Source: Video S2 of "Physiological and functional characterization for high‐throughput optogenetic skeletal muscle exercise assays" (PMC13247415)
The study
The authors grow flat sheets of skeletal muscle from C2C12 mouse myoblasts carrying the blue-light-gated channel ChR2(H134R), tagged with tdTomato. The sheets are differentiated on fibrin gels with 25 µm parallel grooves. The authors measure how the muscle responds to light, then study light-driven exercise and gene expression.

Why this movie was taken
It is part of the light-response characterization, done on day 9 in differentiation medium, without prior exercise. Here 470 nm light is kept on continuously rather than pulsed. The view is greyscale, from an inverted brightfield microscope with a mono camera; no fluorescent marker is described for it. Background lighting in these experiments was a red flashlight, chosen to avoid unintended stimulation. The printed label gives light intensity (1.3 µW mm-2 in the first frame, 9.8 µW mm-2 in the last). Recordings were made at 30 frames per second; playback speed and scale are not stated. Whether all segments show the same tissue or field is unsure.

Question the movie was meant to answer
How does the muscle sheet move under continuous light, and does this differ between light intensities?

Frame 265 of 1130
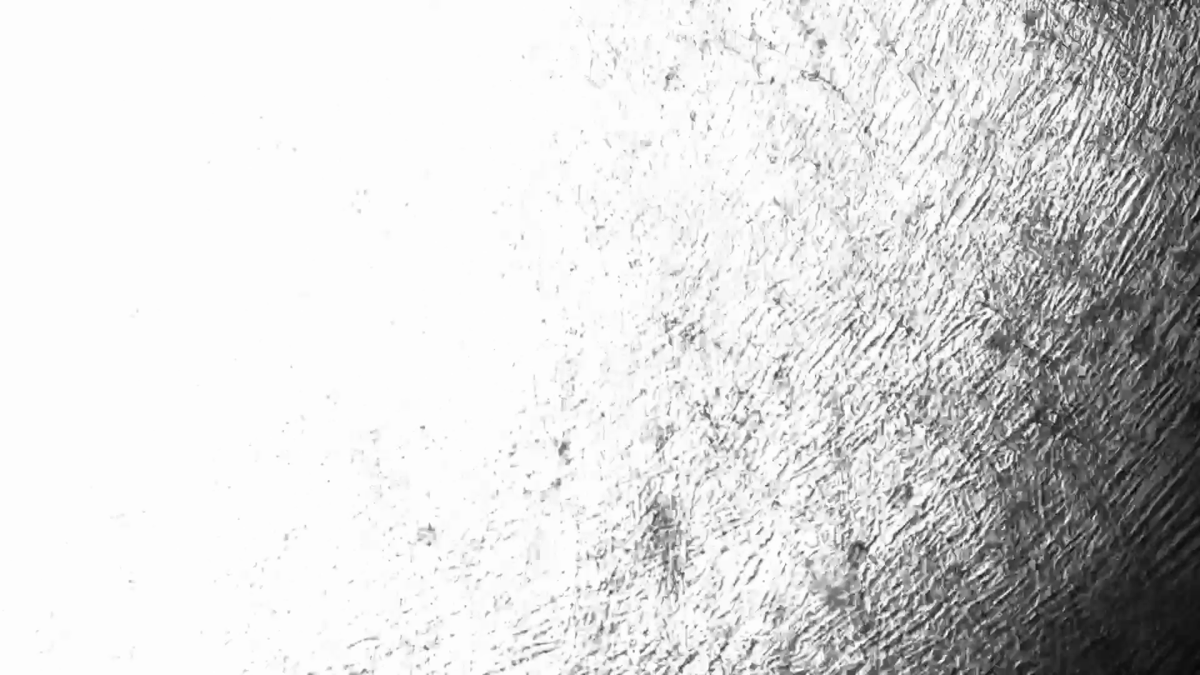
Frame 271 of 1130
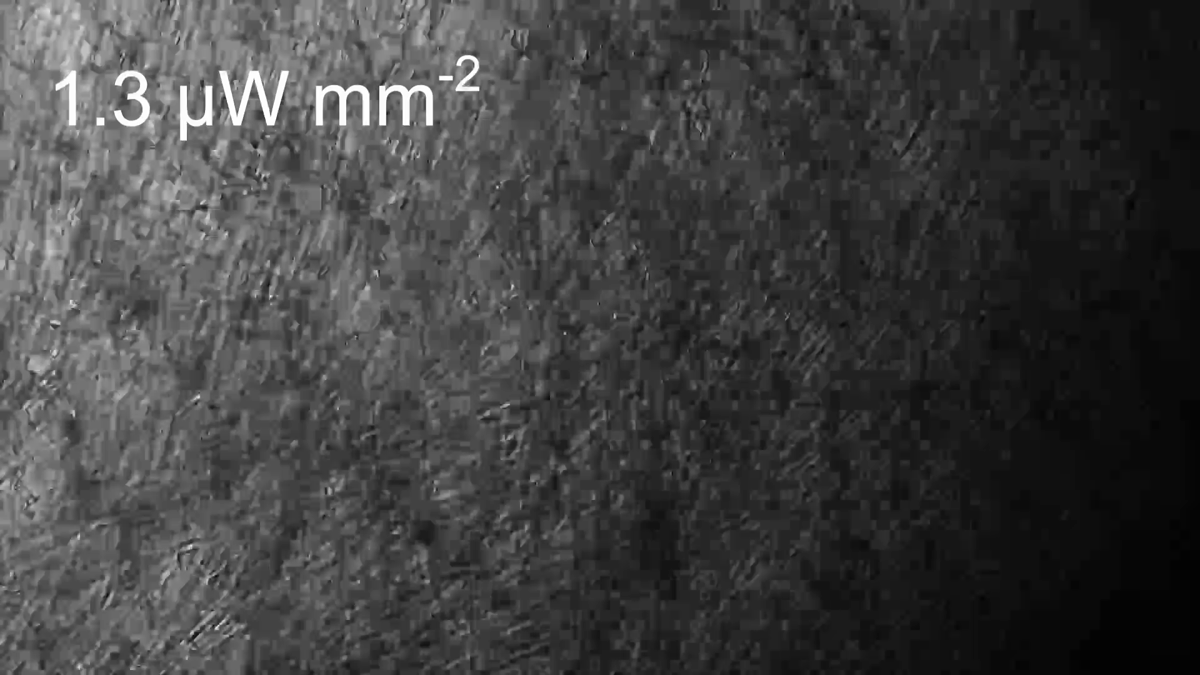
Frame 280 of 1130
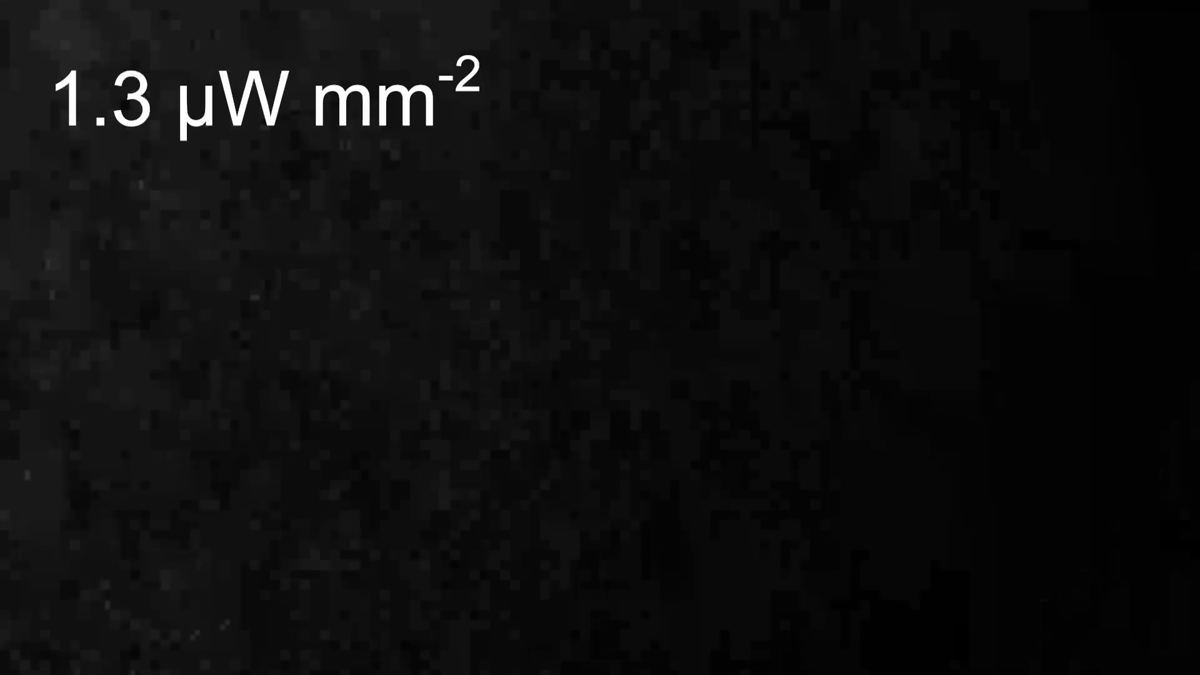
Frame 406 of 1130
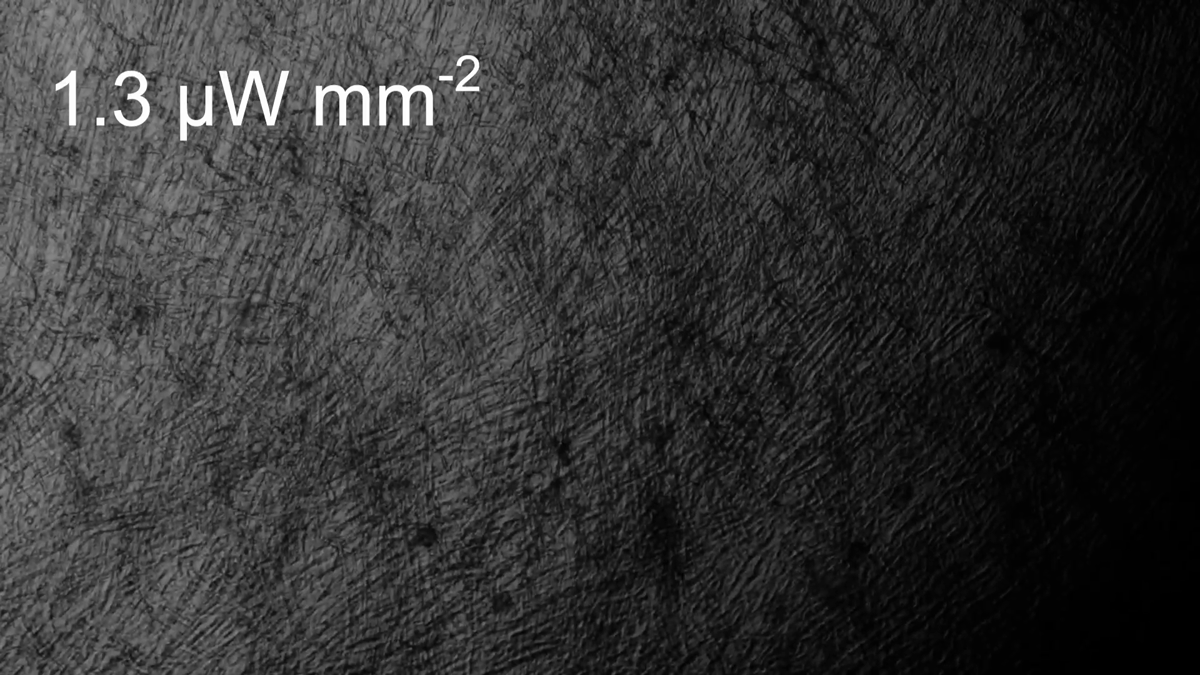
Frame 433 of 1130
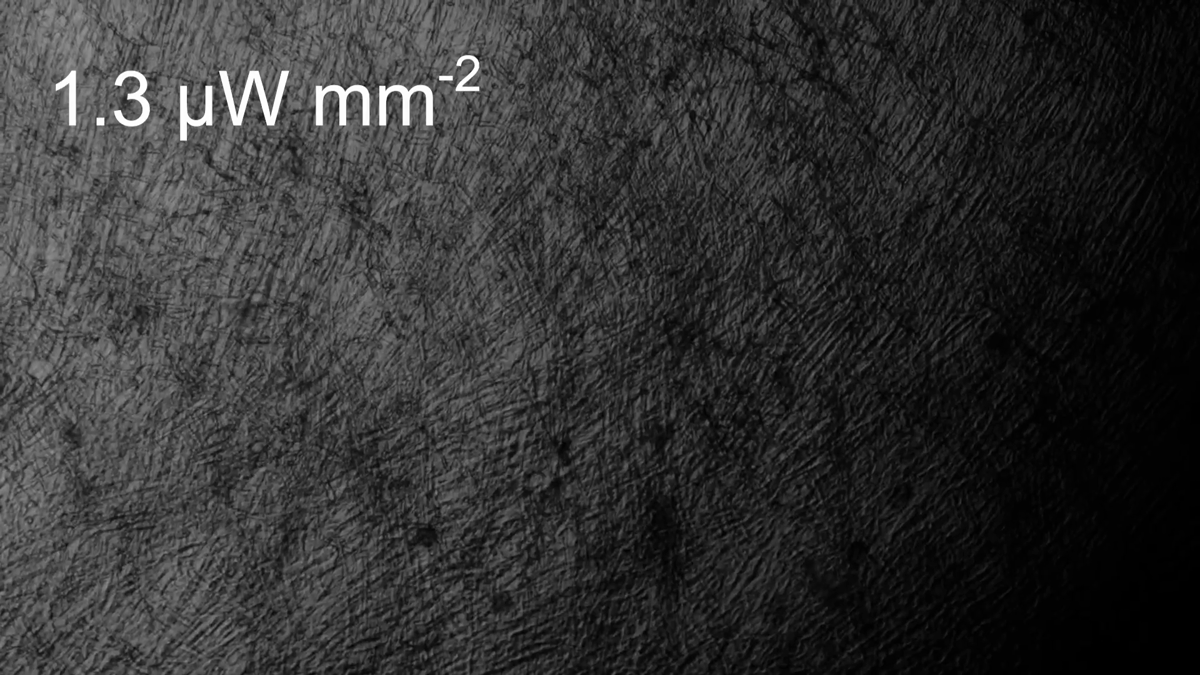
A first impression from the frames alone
Constant, very dim light produces trains of discrete twitches, not tetanus or silence. Seen: under light the sheet fires about 1.9 times per second at 1.3, and about 2.4 to 2.7 at 7.4 and 9.8, without fading and with return to or near rest between most twitches. Known: steady depolarisation can inactivate sodium channels or give one transient contraction, as in explanted soleus under much brighter continuous light (PMC4475236). Inference: at µW mm⁻² doses the residual ChR2 current may sit in a narrow window where it speeds the return to threshold but still lets the membrane repolarise, turning a constant input into rhythmic output. The first second or more is hidden, so an initial fused contraction cannot be excluded.

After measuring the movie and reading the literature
Steady dim light speeds the muscle's own twitching
Lab-grown muscle made sensitive to blue light keeps giving separate, relaxing twitches, only more often, when very dim blue light is left on, which is what the authors already report and plot.

The cause cannot be tested from this movie: that needs ChR2-negative sheets, voltage records and a blocker. What can be tested is the movement, and there the first reader is right.

Cultured muscle sheets often twitch on their own. Under steady dim blue light this one neither stays contracted nor goes quiet. In 3 of 3 light segments, over 2 fields, it gives separate twitches (33 in all) at 1.98, 2.47 and 2.75 Hz for 1.3, 7.4 and 9.8 µW mm-2. Just before, in the dark, it twitched at 1.04 Hz in the first field and once in about 2.4 s and 3.4 s in the second. Video S1 supports the 30 frames per second clock: its 74 frames match the roughly 2.35 s of Fig 1d. The sheet relaxes to within 10% of its lit rest in 27 of 30 gaps, and height does not fall in any segment. The three incomplete relaxations come first, straight after about 1.6 s of saturated picture, so a brief initial fused contraction is not excluded. Brightness shows no flashes and no frames repeat.

Several measurements limit the reading. Differences between intensities within this movie are not significant (p 0.06 to 0.22). The 1.3 rate, though faster than its own dark stretch (p = 0.006), has a published average inside the spontaneous spread. Twitches in light are larger than dark ones, which may be recruitment or blurred dark exposures. Steady tone in light could not be measured, because contrast inverts.

Dark and light twitches deform the field alike (cosine 0.90-0.94, against 0.10 between fields). I infer that light speeds the existing rhythm, but this is weak evidence: the whole visible field moves in every twitch, so direct drive might look similar. A small steady ChR2 current that shortens the approach to threshold is the likely cause. Heart co-cultures show comparable behaviour at 17-57 µW mm-2, absent without ChR2 (PMC7904933). The proposed 'narrow window' has little support: Fig 1g still shows a rate near 4 Hz at 50 µW mm-2.

The paper already says all of the central part. It contrasts the decaying tetanus of in vivo work with faster spontaneous twitching here, gives about 2 to 4 Hz, and cites Fig 1g and this video, titled 'Frequency modulation with constant illumination'. Figs 2 and 3 and the supplement legends add nothing on this experiment; the supplement's pictures could not be displayed.

Verdict: real and correctly seen, but it is the movie's stated message. Only the degree of relaxation and the pattern match are left over, and both are minor.

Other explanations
1. Source pulsed at 2-3 Hz. Against: brightness varies at most 1.2% while the source lights the field, intervals are uneven (10-22 frames at 1.3), paper says continuous. Pulsing far above frame rate not excluded. Likelihood 0.03.
2. Heating or other non-specific light effect. Only indirect evidence against: very low dose (inference). No ChR2-negative sheet. Likelihood 0.07.
3. Ordinary variation or drift of the spontaneous rate. For: at 1.3 the plotted average lies inside the spontaneous spread, and the dark stretches are short. Against: all 3 segments speed up. Recording order and gaps are not stated. Likelihood 0.25 at 1.3, 0.05 at 7.4 and 9.8.
4. New fibres driven directly by light, rather than a faster spontaneous rhythm. For: larger twitches in light. Against: similar deformation pattern, which is weak evidence. Likelihood 0.15.
5. Imaging artefact. Against: coherent 7-9 px movement of the whole visible field. Likelihood 0.02.
6. Hidden initial fused contraction. Not excluded in the first ~1.6 s at 7.4 and 9.8; three early incomplete relaxations would fit its tail, or ordinary early fast firing (first two intervals at 9.8 are 8 frames), or poor tracking as exposure settles.

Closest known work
PMC13247415 (source, opened): same finding, same contrast with tetanus, same video.
PMC4475236 (opened): ChR2 mouse soleus; continuous light gives an initial peak declining to basal level. Differs: adult muscle and opposite outcome; the intensity of the continuous run was not found in the passages read, pulsed tests used mW mm-2.
PMC7904933 (opened): nearest mechanism outside skeletal muscle. Continuous light on ChR2 myofibroblasts coupled to cardiomyocytes gives diastolic depolarisation and repetitive beating: 4/10 samples at about 17 µW mm-2, 6/7 at 57, none without ChR2, cycle shortening as current rises. Differs: heart cells, current from coupled cells, doses about 2-40 times higher.
PMC3904216 (opened): neuronal firing and depolarisation block under ChR2 at 10-40 mW mm-2.
PMC4650824 (opened): ChRGR in C2C12; pulsed training in the passages read.
PMC9054908 (not opened): sub-threshold light altering cardiac action potentials.
Left as new: only the degree of relaxation and the dark-light pattern match.

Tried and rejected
Gradient-based displacement against the median frame: underestimates 7-9 px movements. First cross-correlation run failed on a library argument. Looping and slow-pulsing tests found nothing. Saturated stretches cannot be tracked. A dose-dependent rise within this movie was not established (p 0.06-0.22). An amplitude rise in light was measured but not claimed, because dark frames appear held; half-height spans are similar (4-8 frames dark, 6-8 light). Supplement pictures could not be displayed. Searches of openly licensed papers found no separate report of steady-light twitch trains in skeletal muscle.

